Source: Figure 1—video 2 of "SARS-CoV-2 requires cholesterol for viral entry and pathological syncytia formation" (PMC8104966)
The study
The authors mix human cells expressing ACE2 with cells expressing SARS-CoV-2 spike, as a virus-free model for studying how the two proteins interact across apposed cell membranes, and use live microscopy, spike variants and drug screening to study the process.

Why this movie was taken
It is part of the basic description of the live co-culture. Human U2OS osteosarcoma cells stably express either full-length spike tagged with GFP (green) or ACE2 tagged with mCherry (magenta); both are membrane proteins. No drug is described for this movie. Cells were on fibronectin-coated glass at 37°C and filmed on a laser-scanning confocal microscope (60x oil objective). Single panel, two colours merged. The printed clock (hours:minutes:seconds) gives time since the spike-GFP cells were plated and runs from 00:13:32 to 02:20:24; the frame interval is not stated. Scale bar 10 µm.

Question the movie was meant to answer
When a spike cell and an ACE2 cell are placed together, what happens to the two tagged proteins and to the two cells over about two hours, where and when?

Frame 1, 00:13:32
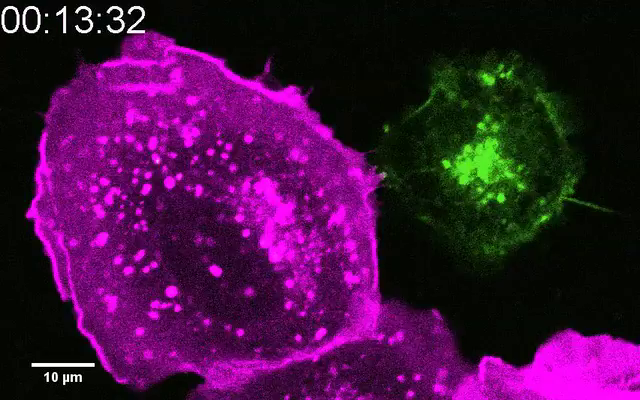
Two human osteosarcoma cell populations meet here, one displaying the receptor ACE2-mCherry and the other spike-GFP, so the virus-host encounter is rebuilt between two plasma membranes. Spike is a trimer made in the secretory pathway; from other work, its S1 part binds ACE2, and after protease cleavage its S2 part can refold and pull the two membranes together until they fuse. The experiment asks whether binding in trans clusters the proteins, moves them or merges the cells, and how fast.

At about 13 minutes after plating, the cells are still separate and have only begun to touch. The large, well-spread ACE2 cell carries receptor along its edge and ruffles, in many scattered vesicles, probably endosomes or lysosomes, and in a juxtanuclear mass, probably Golgi-associated, beside the dark nucleus. The newly plated spike cell is much smaller and probably still spreading. Most of its spike sits in a central cluster of compartments, probably Golgi and endosomes, with a weaker amount at the surface and on one thin protrusion.

Fine ACE2 cell projections reach the spike cell's near margin, where one tiny spot carries both signals, possibly the first spike–ACE2 contact. No extended interface exists, and neither label has visibly spread through the other cell, so there is no sign of fusion yet.

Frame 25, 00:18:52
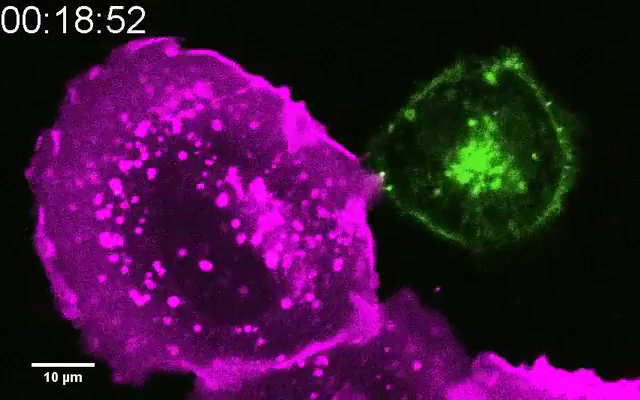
The two cells are turning a tentative touch into a lasting attachment. Thin ACE2-bearing projections keep bridging the gap at the same place until about 17 minutes. Over the next two minutes the ACE2 cell pushes a broader wedge of its edge onto the spike cell, with a bright spot carrying both labels at its tip. That persistence strengthens the earlier reading of a first spike–ACE2 contact: trans binding probably holds the membranes together while actin-driven protrusion widens the patch. The ACE2 cell ruffles around much of its margin, so this protrusion need not be a response to spike.

The spike cell has not enlarged, so my guess that it was still spreading gains no support. Its outline is rounder, its thin protrusion is gone, and surface spike forms a clearer rim, though a slight focus shift could contribute. A few pale puncta on that rim may carry both labels, perhaps transferred ACE2, but this is uncertain. Neither label has spread through the partner cell, so there is still no sign of fusion.

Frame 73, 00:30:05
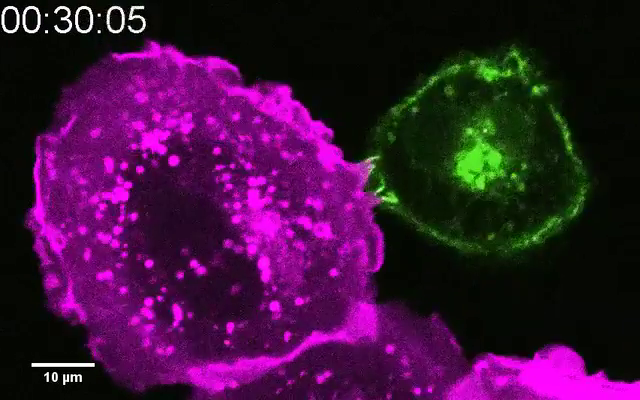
The contact first thickens into a short shared strip and is then pulled apart into finger-like bridges. From about 20 to 23 minutes the single spot becomes a continuous strip some 5–7 µm long carrying both labels, as the ACE2 cell's wedge stays pressed against the spike cell. It then shrinks, and by 29–30 minutes gaps have opened between the cell bodies, which remain joined by two groups of short links spread over about 8 µm. The membranes are therefore held at many points but not sealed.

The links carry both labels, and spike is brighter on some of them than along most of the nearby rim. Trans binding is probably trapping spike and ACE2 as they diffuse into these points, although membrane folded into thin fingers would also look bright. The links may be filopodia from either cell, or tethers left where bound membrane resisted the margins moving apart. That they survive the separation argues for firm adhesion.

The spike cell widens only slightly, by about a tenth in area, which gives weak support to slow spreading. The ACE2 cell keeps ruffling along its free edges, so that activity is not specific to contact. Neither label spreads into the partner cell: they are bound, probably, but not visibly fused.

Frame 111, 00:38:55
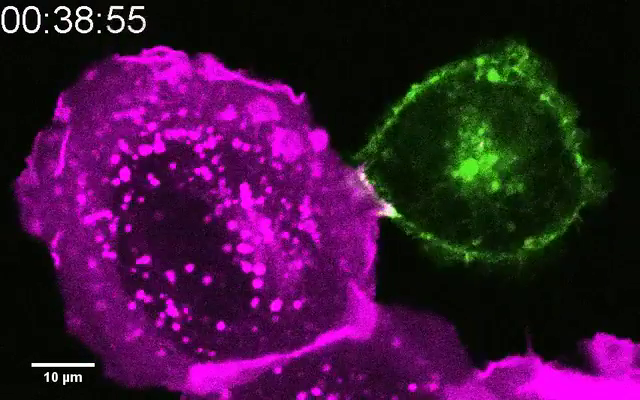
The bridges are consolidating into a short shared interface again, longer than the strip that formed and broke at first. Separate links persist until about 36 minutes. Over the next three minutes, the gap between the two groups narrows and a nearly continuous strip about 10 µm long carries both labels, strongest at its two ends. ACE2 now matches spike more closely there, as expected if each protein is trapped by its partner in trans, though overlapping or folded membrane could add to the signal. In other spike-bound cells, photobleaching showed ACE2 in such contact clusters to be almost immobile (PMC10507024), which fits trapping.

The spike cell's near margin tapers onto the ACE2 cell, suggesting that adhesion holds it under tension or that it is spreading along its partner. Its central spike cluster looks looser and dimmer, perhaps through trafficking or a focus change.

The ACE2 cell keeps ruffling at free edges, raises ring-like folds beneath one margin at about 34–36 minutes, and shuffles its vesicles with no obvious bias toward the contact. Neither label spreads through the partner, so fusion is still not visible.

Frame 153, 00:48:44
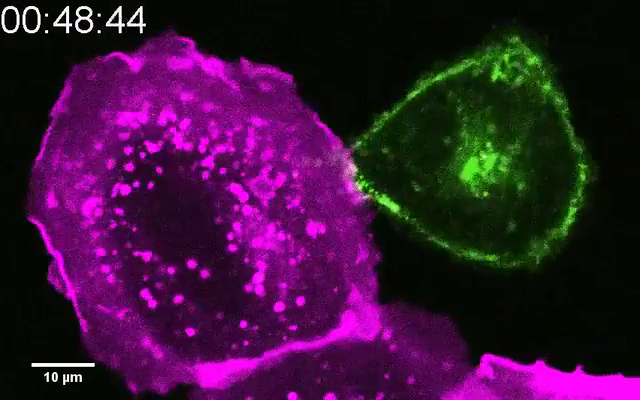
The two cells stay bound through a small, remodelling junction rather than one that grows steadily. The strip I called nearly continuous breaks back into separate links within two minutes, so consolidation was less settled than I suggested. By 48 minutes the cell margins meet more closely over roughly 7 µm. Mixed signal is concentrated in the upper part, while the lower part is mostly spike-bright puncta, probably because ACE2 links there were lost or spike membrane folded. A faint pale haze reaches a few micrometres onto the ACE2 cell, perhaps from overlapping membrane or transferred spike.

The spike cell becomes more teardrop-shaped, with straightened sides converging on the contact, which supports adhesion under tension.

In the ACE2 cell, a ring-shaped, receptor-lined compartment appears beneath the ruffling margin, moves inward and shrinks over several minutes, then lingers beside the juxtanuclear vesicles. It is probably a macropinosome and carries no visible spike, so this looks like ordinary membrane uptake. Neither label spreads through the partner, so fusion remains undetected.

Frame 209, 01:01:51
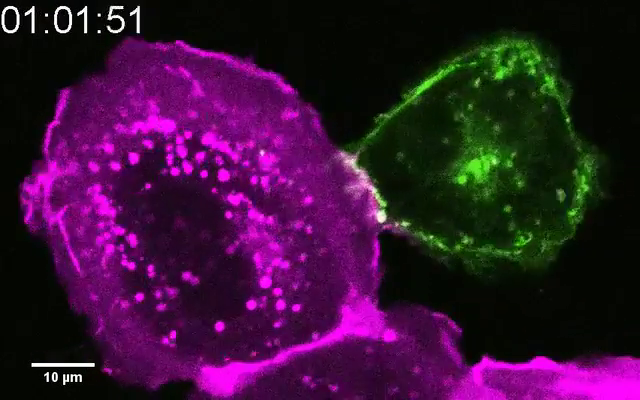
The junction is zippering along the spike cell's margin, with most of the gain after about 57 minutes, and the first receptor slips past it at the very end. Spike and ACE2 share a nearly unbroken strip about 12 µm long, ending in an intense spot at its lower end. The stretch that was mostly spike now carries ACE2 too, so any loss of links there was temporary, or that margin was not yet engaged. Membrane apposition probably lets new trans pairs form beside existing ones. Short pale fingers reach onto the ACE2 cell, making interdigitated or overlapping membrane likelier than a diffuse haze.

From about 01:01 a faint ACE2 signal extends a few micrometres beyond the intense spot, along the spike cell's free lower margin. It could be a thin ACE2 cell lamella following its partner, or receptor diffusing through a new fusion pore; the rest of the spike cell's rim carries no ACE2, so fusion cannot be claimed yet.

In the same minutes several spike-bearing puncta appear inside the ACE2 cell's near side, where earlier there were almost none. They may be internalised spike–ACE2 membrane pulled from the junction.

The spike cell extends faint skirts along its free edges, and spike-lined vacuoles appear beneath its ruffles, probably macropinosomes. The ACE2 cell's ruffling away from the contact continues.

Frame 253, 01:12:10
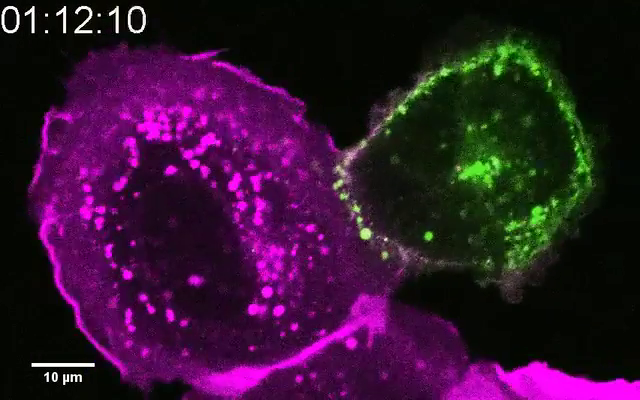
The first persuasive sign of fusion appears: ACE2 is spreading over the spike cell's own surface. The signal that had just passed the junction extends along the lower margin by 01:03–01:04. A diffuse ACE2 haze also rises across the near part of the spike cell from about 01:03 and reaches its middle by 01:07. By about 01:10 receptor lines both flanks, and by 01:12 even ruffles well away from the contact carry both labels, while the farthest rim has only a trace. Such a front, crossing roughly 30 µm in ten minutes, is about what membrane-protein diffusion through a fusion pore should give; hemifusion would not, because ACE2-mCherry spans the membrane. ACE2 membrane creeping over the spike cell remains possible, especially along the lower margin.

The continuous strip meanwhile breaks into a chain of spike-bright beads with less ACE2 between them. Spike S2 may be staying clustered while the double membrane rounds into vesicles or the pore widens. The spike cell's base broadens against the ACE2 cell, from roughly 17 to 25 µm, and its rim grows punctate.

Spike-bearing puncta become more frequent in the ACE2 cell's near side, so some spike already enters it in vesicles. Spike does not visibly flood that cell, and most vesicles keep to their own side.

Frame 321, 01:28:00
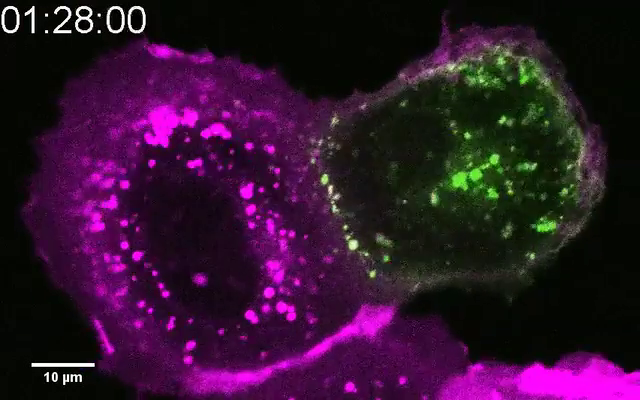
The two cells are now probably one fused membrane system. ACE2 goes on from the first mixing to line the spike cell's whole free surface, and by 01:25 to 01:28 it is richest in ruffles on the side farthest from the contact. Coverage of every flank, far as well as near, favours diffusion through an open connection over ACE2 membrane creeping across; the ruffles probably look brightest because they are folded membrane or gather receptor.

The donor side agrees. Receptor signal over the ACE2 cell falls by about a quarter in these 16 minutes, while a neighbouring ACE2 cell stays steady, so bleaching is unlikely. Receptor draining into the partner would explain it, though internalisation may contribute.

The neck widens from about 25 to 34 µm, and its upper notch fills until the outlines run together, as expected if fusion pores expand or merge. The old boundary persists as a row of beads some 20 µm long, carrying both labels, probably trapped spike–ACE2 membrane.

Spike fades from the rim, leaving larger internal puncta. Endocytosis, or dilution into the bigger shared surface, could explain this; a focus shift may contribute. Spike remains barely detectable over the ACE2 surface and appears there mainly as scattered puncta, so surface mixing outpaces mixing of organelles.

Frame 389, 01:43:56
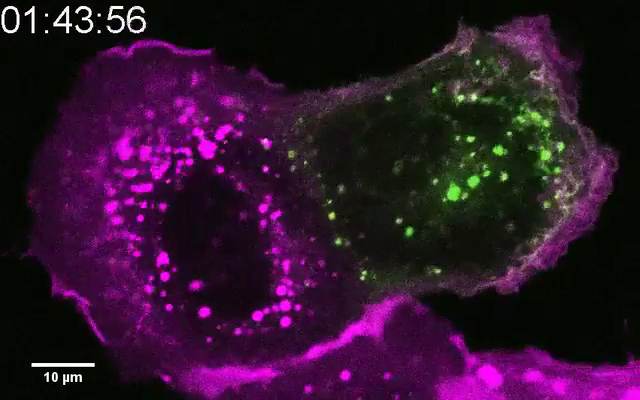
The fused pair is dismantling its old boundary, and its two nuclei begin to approach. The row of spike–ACE2 beads holds its line until about 01:36, then roughly halves within five minutes, leaving a few scattered puncta by 01:44. The trapped complexes are probably being endocytosed or dispersing as remnants of double membrane break up, though some may leave the focal plane. The upper notch flattens into a continuous slope, so the neck is still broadening, slowly.

On the former spike side, a rounded area outlined by a faint spike-bearing rim lies between the neck and the central spike vesicles; it is probably that cell's nucleus within its nuclear envelope. It shifts toward the neck while the ACE2 cell's nucleus shifts to meet it, so their centres close from about 38 to 33 µm. Motors pulling along a microtubule network that is becoming shared could do this, as could cell-shape change.

On the far side, broad ACE2-rich ruffles spread outward, and ring-like folds or vesicles carrying both labels gather beneath them. Macropinocytosis of the mixed membrane would explain these, and internalisation may add to spike's loss from the rim.

In the ACE2 cell, the compact juxtanuclear vesicle mass loosens and spreads along the nucleus. A few pale puncta still lie on the ACE2 side, but the main vesicle populations remain apart.

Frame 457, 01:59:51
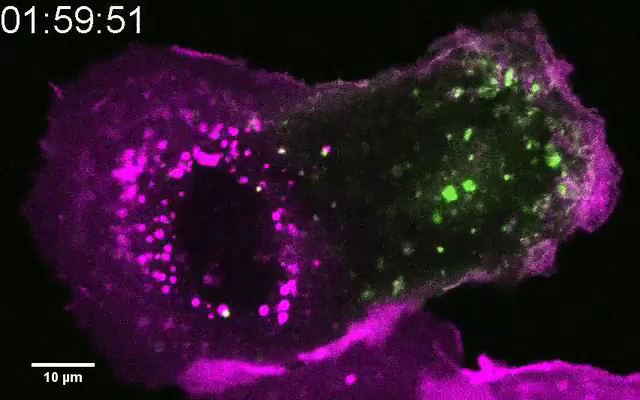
The fused pair is sharing more of its interior, while its two nuclei keep closing in. From about 01:52, bright puncta carrying both labels appear in the neck and at the edge of the ACE2 cell's nucleus, larger and brighter than most of the earlier pale ones. By 02:00 one lies at the nucleus's far end beside an ACE2 vesicle, and another sits within the former spike cell with ACE2-rich signal. They are probably endosomes holding spike–ACE2 complexes, some perhaps internalised from the old boundary and carried along microtubules, although their origin and paths cannot be traced. This strengthens the case for cytoplasmic continuity, but uptake of shared surface could also deliver them.

The nuclear centres are now about 29 µm apart, down from about 33 µm, with both nuclei having moved toward the neck. A weak, diffuse spike signal is also building over the ACE2 half, strongest near the neck, so spike is crossing too, far more faintly than ACE2.

Receptor over the ACE2 half has fallen to about 40 per cent of its pre-fusion brightness, while the neighbouring ACE2 cell is unchanged. Most ACE2 vesicles still ring their own nucleus, and some regroup into a dense clump beside it, so the earlier loosening was temporary. Across the neck, spike vesicles stay about as numerous, with two large ones persisting. The far margin keeps ruffling with mixed, ACE2-rich membrane.

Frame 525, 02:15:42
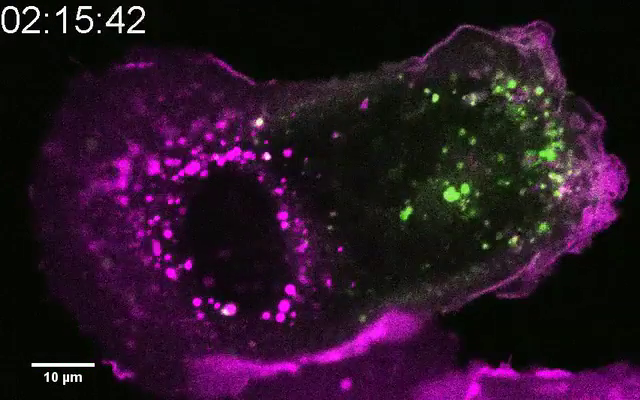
The fused pair is mixing its organelles slowly, while its surface stays shared and its nuclei draw closer. A punctum carrying both labels lingers in the neck until about 02:08. Pale puncta then appear beside the ACE2 cell's juxtanuclear vesicles and remain there, perhaps the same endosome arriving among them, though its path cannot be followed. A few ACE2-rich vesicles now sit on the former spike side, so exchange probably runs both ways, although local uptake of shared membrane could also make these.

Most compartments keep to their original halves. A spike vesicle drifts about 5 µm toward the neck, while the two large ones draw together, perhaps clustering or beginning to fuse. Spike vesicles grow somewhat more plentiful beneath the far margin, as uptake of the mixed membrane there would predict, though focus could contribute.

That margin throws up mixed, ACE2-rich ruffles. Loops on its lower flank appear around 02:02 and collapse within minutes, consistent with ongoing macropinocytosis.

ACE2 vesicles still surround their own nucleus. The spike side's nucleus, a rounded area with a faint spike-bearing rim, has moved up behind the neck, so the nuclear centres are now about 26 µm apart, down from about 29 µm. The nuclei therefore gather steadily while the vesicles around them stay largely apart.

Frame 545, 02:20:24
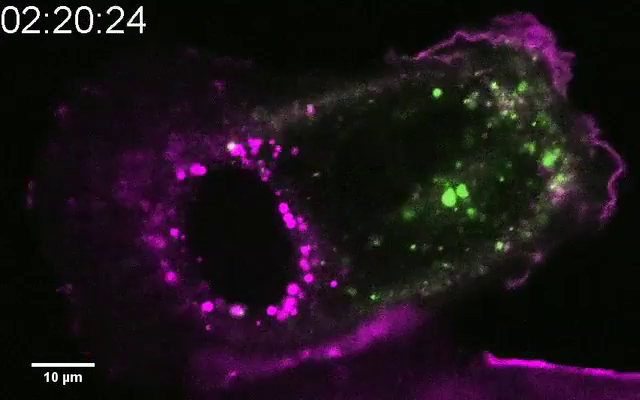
The fused pair ends the movie with a shared surface, two nuclei drawn toward each other and only limited exchange of its vesicles. The spike side's nucleus now stands out as a dark disc with a thin rim just behind the neck, and its centre lies about 24 µm from that of the ACE2 cell's nucleus. Syncytia commonly gather their nuclei, and this pair is moving that way, although the two have not met.

A punctum carrying both labels stays among the ACE2 vesicles at the nucleus's edge nearest the neck, supporting slow endosomal mixing. Most ACE2 vesicles still ring their own nucleus, while most spike remains in the other half. The two large spike compartments remain distinct, so clustering fits better than the fusion I suggested.

The ruffled far margin still carries mostly ACE2. A loop on its lower flank is lost by about 02:17, and the broad folds thin to isolated curls by 02:20. Because peripheral ACE2 vesicles and flat membrane fade together, in the neighbouring cell as well, a rising focal plane probably explains much of this, rather than retraction or receptor loss.

That neighbouring ACE2 cell borders the pair's ACE2 side with no obvious spike-rich junction, perhaps because too little spike reaches that surface.

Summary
Spike on one cell binds ACE2 on another, which brings their plasma membranes together; from other work, cleaved spike then refolds its S2 part to fuse them. The cells first touch through fine ACE2-bearing projections at about 00:13. The contact becomes a short dual-labelled strip by 00:20–00:23, is pulled into separate links by 00:30, then forms a strip of about 10 µm at 00:39, which breaks up and reforms. Trans binding probably traps both proteins there. After about 00:57 the junction zippers to roughly 12 µm.

From about 01:01 ACE2 passes the junction, and by 01:12 it lines both flanks of the spike cell, while the junction breaks into spike-rich beads. By 01:28 ACE2 lines that whole surface, the neck has doubled in width since 01:02 and receptor has thinned on the ACE2 cell, so the cells have probably fused. The beads mostly disappear between 01:36 and 01:44, perhaps by endocytosis or dispersal. Spike-bearing puncta appear inside the ACE2 cell from about 01:00 and brighter ones from 01:52, but most ACE2 and spike compartments keep to their original halves through 02:20. The two nuclei approach each other, from about 38 µm apart at 01:28 to 24 µm at the end.

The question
Largely answered for one pair. Spike and ACE2 first accumulate together at the contact (00:20–00:39). ACE2 then moves over the spike cell's surface, while spike concentrates in junctional beads (01:12:10). The two outlines merge through a broadening neck, with the beads dispersing (01:43:56), and the pair stays joined, nuclei converging, to the end (02:20:24). This sequence strongly suggests fusion, with surface mixing starting at about 01:01–01:05, roughly 50 minutes after contact. Receptor over the ACE2 cell falls by about 60 per cent by 02:00 while a neighbour's stays constant, which supports real transfer. The movie does not show the pore opening, because both labels are membrane proteins and no cytosolic marker reports content mixing. Spike's fate is less certain, as focus changes affect its brightness.

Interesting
First, mixing is lopsided: ACE2 covers the spike cell, but spike rises only faintly over the ACE2 half, slowly and mostly after 01:30. Dilution into a larger membrane, spike retention in beads, or endocytosis could explain this. ACE2 held in spike contacts was almost immobile in other cells (PMC10507024), so trapped spike may be immobile too. I am confident of the asymmetry, not its cause. Photobleaching recovery of each protein, plus surface labelling of spike, would test it.

Second, spike-rich beads hold the old boundary for some 35 minutes after ACE2 begins spreading. They could be vesiculated double membrane left between expanding pores, or clustered spike on a continuous surface. I am moderately sure they are membrane remnants. Correlative electron microscopy, or a membrane dye with endocytosis inhibitors, would distinguish these.

Third, the nuclei converge while vesicles remain largely segregated more than an hour after surface mixing begins. Each nucleus may bring its own microtubule organising centre and its own vesicles with it, or a cytoskeletal barrier could hold vesicles apart. I am fairly sure of both observations, though single focal planes miss some traffic. Three-dimensional imaging with cytosolic and centrosome markers, plus actin or microtubule drugs after fusion, would test this.

